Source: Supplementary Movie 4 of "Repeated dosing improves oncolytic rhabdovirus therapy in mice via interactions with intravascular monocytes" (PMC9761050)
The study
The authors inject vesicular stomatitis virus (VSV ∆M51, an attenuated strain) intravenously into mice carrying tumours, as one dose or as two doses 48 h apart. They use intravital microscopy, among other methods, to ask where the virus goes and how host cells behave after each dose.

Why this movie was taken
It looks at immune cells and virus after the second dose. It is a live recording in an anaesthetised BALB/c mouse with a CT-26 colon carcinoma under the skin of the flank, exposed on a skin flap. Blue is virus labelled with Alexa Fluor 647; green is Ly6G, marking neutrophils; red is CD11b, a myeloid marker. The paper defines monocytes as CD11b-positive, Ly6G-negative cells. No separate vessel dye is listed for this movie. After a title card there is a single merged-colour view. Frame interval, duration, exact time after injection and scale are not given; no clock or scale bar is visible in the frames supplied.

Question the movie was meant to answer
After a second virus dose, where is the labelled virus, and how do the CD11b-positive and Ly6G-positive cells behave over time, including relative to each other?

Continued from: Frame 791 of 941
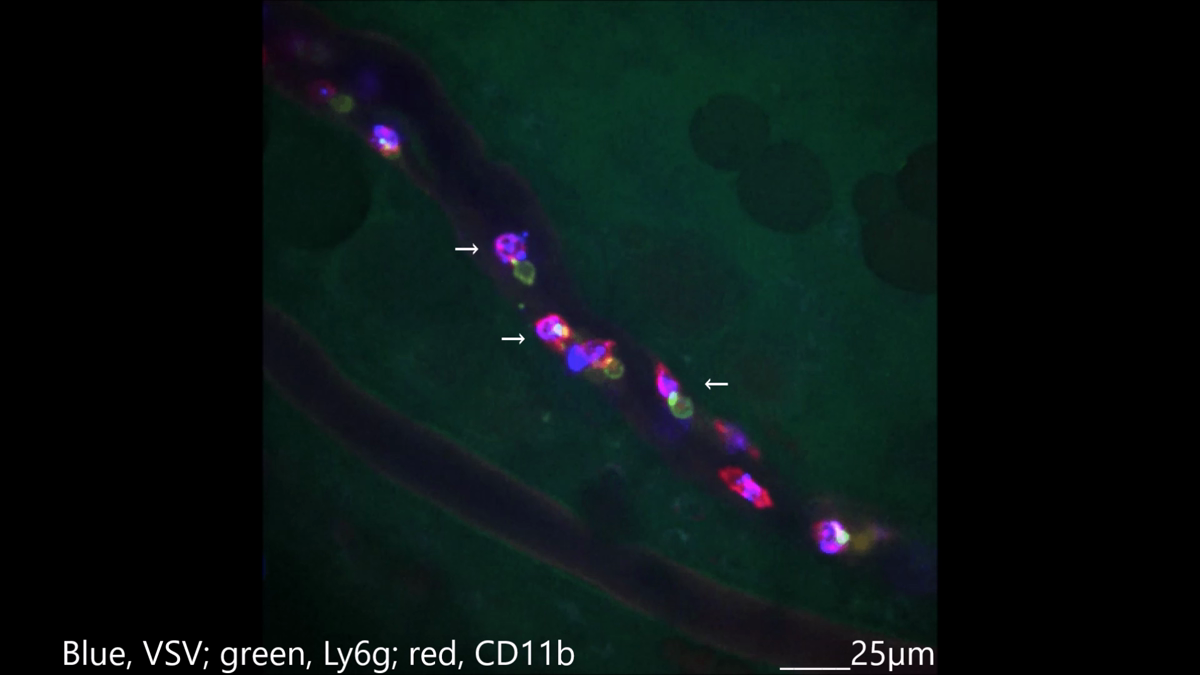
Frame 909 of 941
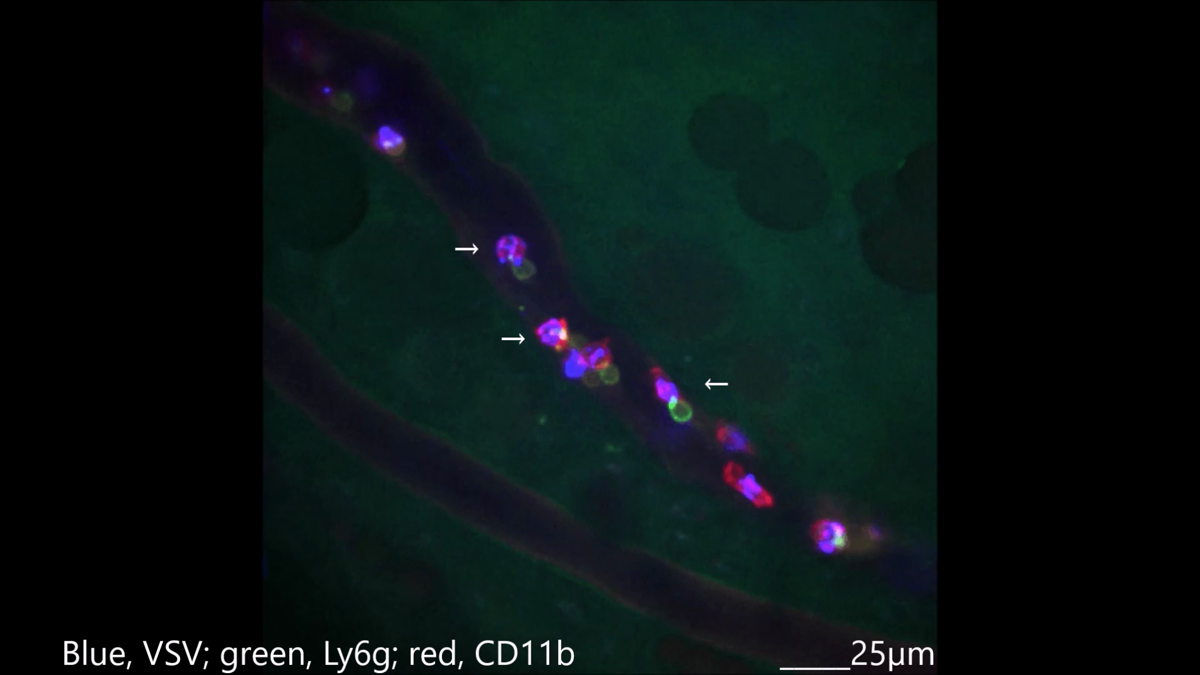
The virus-labelled CD11b-positive cells and their neutrophils stay paired in all three arrowed groups. No anchor leaves and no exchange of partners is clear, so adhesion here is more stable than in the first field. This is despite continuing traffic: elongated Ly6G-positive cells flash through the upstream lumen several times and virus-label streaks pass beside the anchors, none of them retained.

Stable contact still allows movement. In the cluster just below the middle arrow, one neutrophil is lost from view against its CD11b-positive neighbour, then two rims lie side by side beneath it. A second faint rim was already there, so shifting or refocusing explains this better than capture of a new cell. Between the middle arrowed cell and that cluster, where a thin strand had linked them, a dim rim carrying Ly6G and CD11b signal rounds into view and stays, probably a neutrophil bridging the two. In the right-hand group, Ly6G remains concentrated at the join with the virus-bearing cell even as the neutrophil rounds up; a membrane tether, a polarised neutrophil rear or transferred membrane could produce this.

The downstream spindle opens again into CD11b-rich ends around a virus-labelled centre, so my one-cell reading is uncertain. Virus label otherwise stays with its cells, with no clear handover to neutrophils.

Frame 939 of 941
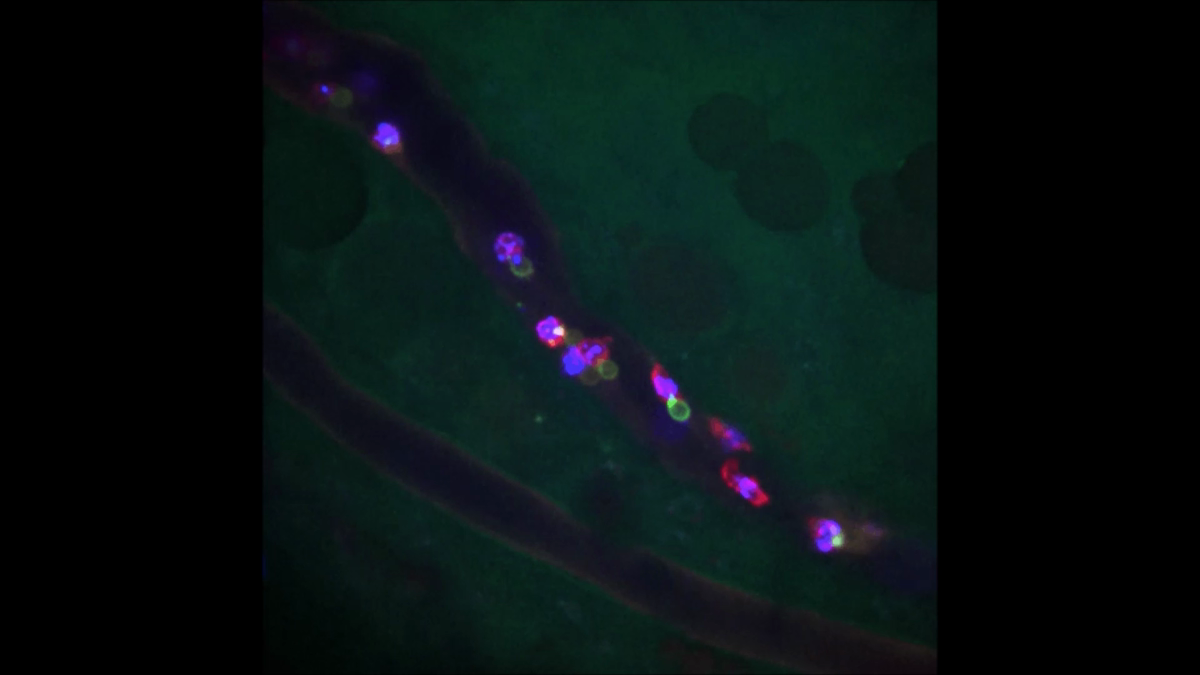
The virus-labelled CD11b-positive cells hold their neutrophils to the end of the recording, with no partner lost or exchanged in the three arrowed groups. Blood still flows past them: virus-label streaks appear upstream at two moments and once beside the downstream spindle, and none is seen to be retained. These are probably fast-moving virus aggregates or virus-bearing platelets or cells, so label still circulates after much of it has settled on adherent cells.

The anchors stay put but remain active. The right-hand one extends its CD11b-rich end along the wall, away from its neutrophil, and the spindle's looped end opens into a hook while its virus-labelled body stays in place. This favours one cell reshaping by actin-driven protrusion, although overlap is not excluded.

Virus stays mainly with the CD11b-positive cells, and the compact Ly6G-virus spots persist without visible transfer to neutrophils. The movie supports durable intravascular pairing, but not its cause, its real duration or its effect on infection.

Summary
After a second VSV ∆M51 dose, CD11b-positive, Ly6G-negative cells, monocytes by the paper's definition, adhere inside tumour vessels carrying virus label and act as anchors that neutrophils join. In the first field (frames 151-671), apparently one winding vessel, most virus-labelled anchors hold their places along the wall while neutrophils behave in several ways. Some stay in the upper cluster of the narrower limb, one on a thin strand (frames 427-667). Others roll past in groups, pause or detach. One released by the wider limb's upper group (by frame 253) is caught by the next cluster down (frame 295); another detaches near frame 619, reaches that cluster and moves on.

In the second field (frames 673-941), three arrowed groups keep their neutrophils without clear exchange, although passing cells and virus streaks show that blood still flows. The anchors reshape without leaving. Integrin adhesion to endothelium and selectin-PSGL-1 bonds or membrane tethers between leukocytes would explain this mixture, but the only adhesion molecule labelled, CD11b, serves as a cell marker. Frame numbers give order only, not real duration.

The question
The movie answers this partly. Virus label lies mainly on or in adherent CD11b-positive cells, with brief streaks in the lumen (frames 265, 277, 429, 721, 871, 927). Several of these cells keep neutrophils throughout the recorded sequences, about 85 successive images in each field: the first shows stable and changing partnerships, the second the most stable pairs. Dark or hazy lumens and passing cells support an intravascular position.

Virus label does not guarantee pairing: the lone cell in the first field gains neutrophils only briefly. The movie cannot give contact times, separate bound from ingested virus, show infection, or show that a second dose caused the pairing. The paper's first-dose movie shows virus spots on vessel walls and with a neutrophil, but without CD11b label, so it is not a matched control.

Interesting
Neutrophils sometimes remain on thin strands or in rows downstream of an anchor (frames 391-667). Membrane tethers may let one adherent cell hold several others against flow. The clearest strand, roughly 7-10 µm, lies within the 2-30 µm measured for tethers of mouse neutrophils rolling on P-selectin in a flow chamber (PMC4928115); its nature is still uncertain. Membrane dye, platelet labelling and acute PSGL-1, P-selectin or CD11b blockade would test this.

Compact spots share Ly6G and virus signal where CD11b-positive cells meet neutrophils (frames 673-941). They could be transferred neutrophil membrane, shared virus or a polarised neutrophil surface; stacked cells remain possible, so confidence is low. Fast z-stacks, neutrophils with a genetic membrane reporter, and electron microscopy could separate these.

Adherent leukocytes line one vessel while its neighbour shows none (frames 673-941). The neighbour carries flow, since a virus streak passes at frame 721, but no leukocyte is clearly seen passing there. Endothelial identity or activation, or a smaller supply of leukocytes, could explain the difference, and I cannot choose between them. Staining for P-selectin, ICAM-1 and venule or arteriole markers, with measured flow and leukocyte counts before virus, would test it.

